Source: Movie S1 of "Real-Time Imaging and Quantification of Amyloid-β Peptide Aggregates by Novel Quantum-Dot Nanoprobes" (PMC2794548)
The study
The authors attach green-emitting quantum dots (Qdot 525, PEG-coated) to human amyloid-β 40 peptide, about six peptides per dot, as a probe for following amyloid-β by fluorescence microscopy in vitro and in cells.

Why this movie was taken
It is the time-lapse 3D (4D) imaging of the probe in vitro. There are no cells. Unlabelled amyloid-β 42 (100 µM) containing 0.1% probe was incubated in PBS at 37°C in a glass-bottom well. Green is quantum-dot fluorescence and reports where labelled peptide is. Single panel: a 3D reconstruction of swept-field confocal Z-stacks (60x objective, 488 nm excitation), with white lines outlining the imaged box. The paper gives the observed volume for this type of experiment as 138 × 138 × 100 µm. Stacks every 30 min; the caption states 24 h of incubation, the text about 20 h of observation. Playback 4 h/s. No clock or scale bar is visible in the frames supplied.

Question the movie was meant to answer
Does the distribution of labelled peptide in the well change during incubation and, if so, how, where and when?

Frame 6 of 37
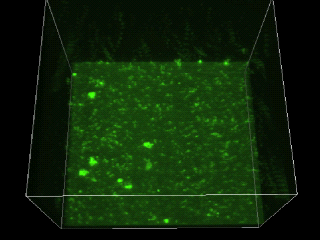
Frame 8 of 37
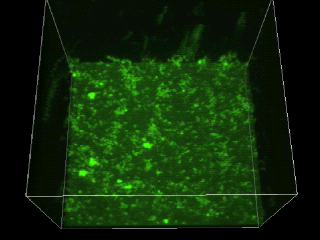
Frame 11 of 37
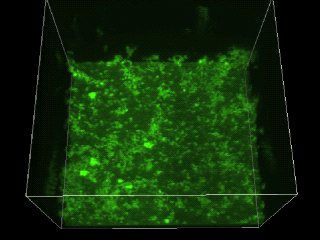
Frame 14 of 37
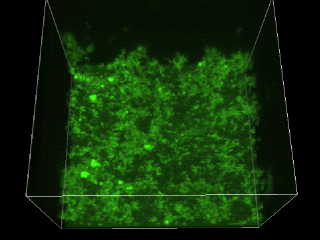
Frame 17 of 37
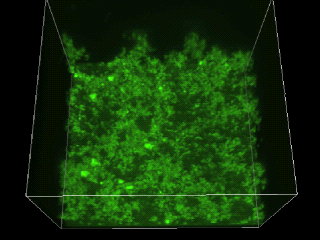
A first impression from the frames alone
A small aggregate stays suspended above the surface with no visible attachment. Frames: a small branched piece keeps nearly the same place above the far edge in frames 9-11, while other suspended material appears as streaks that change from stack to stack. From frame 12 a large lacy mass rises in the same area and the piece is no longer distinguishable. Inference: an unattached aggregate in drifting liquid should not hold station for about an hour, so unlabelled or sparsely labelled amyloid-β 42 strands may already reach into the solution before the probe shows them. With only 0.1% probe, such a dark scaffold is plausible, and it could have helped the later mass land there.

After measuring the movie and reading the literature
"Floating" amyloid clump sits at image box edge
A small amyloid clump that seems to hover unsupported lies against the back wall of the imaged box, where a support just outside the picture could not be seen, so the movie cannot show that it is unattached and gives no evidence for an invisible scaffold.

The key test, looking for what holds the piece, cannot be run: nothing outside the imaged box was supplied, and there is no stain for unlabelled fibrils in this well. What follows concerns one piece in one well.

The piece is real. In Movie S1 a compact object appears above the far edge of the floor in frame 9, and a branched one in frames 10 and 11, while other flocs are smeared into streaks. Movie S2 is the same data from another angle: 9 of 9 floor spots triangulate to within 0.3 px. This allows the piece to be placed in 3D. In both frames 10 and 11 its outer tip lies at about 137 of 138 µm, at the cut face of the volume, and it slopes inward to about 130 µm. Something beyond the face could hold it unseen.

Holding still is shown for one of two intervals. From frame 9 to 10 the object dropped about 6 µm and changed shape, and it matches no better than unrelated flocs. From 10 to 11 it is convincingly the same (template 0.95), shifted 2-3 µm. That fits a floc arriving and lodging before a mass fills the site in frame 12.

Three measurements limit my own reading. First, the view selects for the wall: at this height a piece stands clear of the mat in S1 only if it is within about 13 µm of the far face. A second isolated piece at the same face is therefore weak support. Second, in a wider census 14 of 46 isolated components persisted, but most could not be placed in depth, and one seems to be about 10 µm inside. Third, the piece is not cleanly separate: in S1 it joins the mat at a low threshold, while S2 shows a dim gap that blur could produce. A thin labelled contact inside the box stays possible.

The dark scaffold has no evidence for it. The authors report that the probe enters fibrils about as efficiently as plain peptide, and Fig. 3c shows single filaments labelled at 0.1%. Only a lone, dim fibril would escape this display.

The source paper already says that aggregates from solution land on the growing mat, and its 5 h panel appears to print this clump without comment. End-point views of other samples show labelled arms, overhangs and edge clumps. No related paper opened describes a tethered floc. What is left is a caution about display: "no visible attachment" cannot be read at the edge of the imaged volume. Support from outside is my best guess, at 0.55; it is inferred, not seen.

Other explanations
1. Thin labelled contact within the box, lost to blur, compression or display: about 0.22. For: tapering tip, and no isolation at threshold 38 in S1. Against: dim gap in S2 and about 9 µm height difference.
2. Hidden unlabelled or sparse Aβ42 scaffold (first reader): about 0.06. For: no bright bridge. Against: probe incorporation reported similar to plain peptide, 1.9 µm spacing at 0.01%; single filaments visibly labelled at 0.1% in Fig. 3c; I estimate 2-4 dots per µm of fibril. A lone fibril could still fall below this display.
3. Slow, nearly neutral floc with no attachment: about 0.10. Against: other flocs streak during a stack while this one is compact and shifts only 2-3 µm in 30 min. For: it did descend before.
4. Different flocs: about 0.07 for frames 10-11; about 0.4 for frame 9 versus 10.
5. Duplicate stack: rejected.

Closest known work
Nearest: PMC2794548 (source, opened). Same data; already reports aggregates from solution settling onto the mat. Left over: the 3D position of one clump and the correction that it lies at the cut face, which is about the display rather than biology.
PMC7139405 (opened, keyword passages): real-time 3D QD imaging of Aβ, tau and α-synuclein, QDs evenly along fibrils; no suspended tethered piece found.
PMC6384891 (opened, keyword passages): 3D time-lapse confocal of QD-tagged Aβ and tau; none found.
Abstracts only: PMC11508868, PMC3753230 (same method), PMC3323903, PMC8836192 (effect of labels on fibrils).

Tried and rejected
One-hour station-keeping: dropped, only 1 of 2 intervals holds.
"2 of 2 persistent pieces at the wall" as evidence: downgraded, because the view only isolates low pieces that are near the far faces.
Patch correlation: not specific, the mat edge enters the window.
First census: 13 objects, misses the frame-10 piece and excluded the frame 12-13 blob. Second census: 46 components, 14 persistent; depth ambiguous for most, and it also misses the frame 10 and 11 piece because it joins the mat at threshold 38. Neither is used as a rate.
One point (frame 10 right arm) triangulated to y = 156, outside the box: a mismatched feature, discarded.
Bridge intensity: neither a stalk nor its absence is shown.

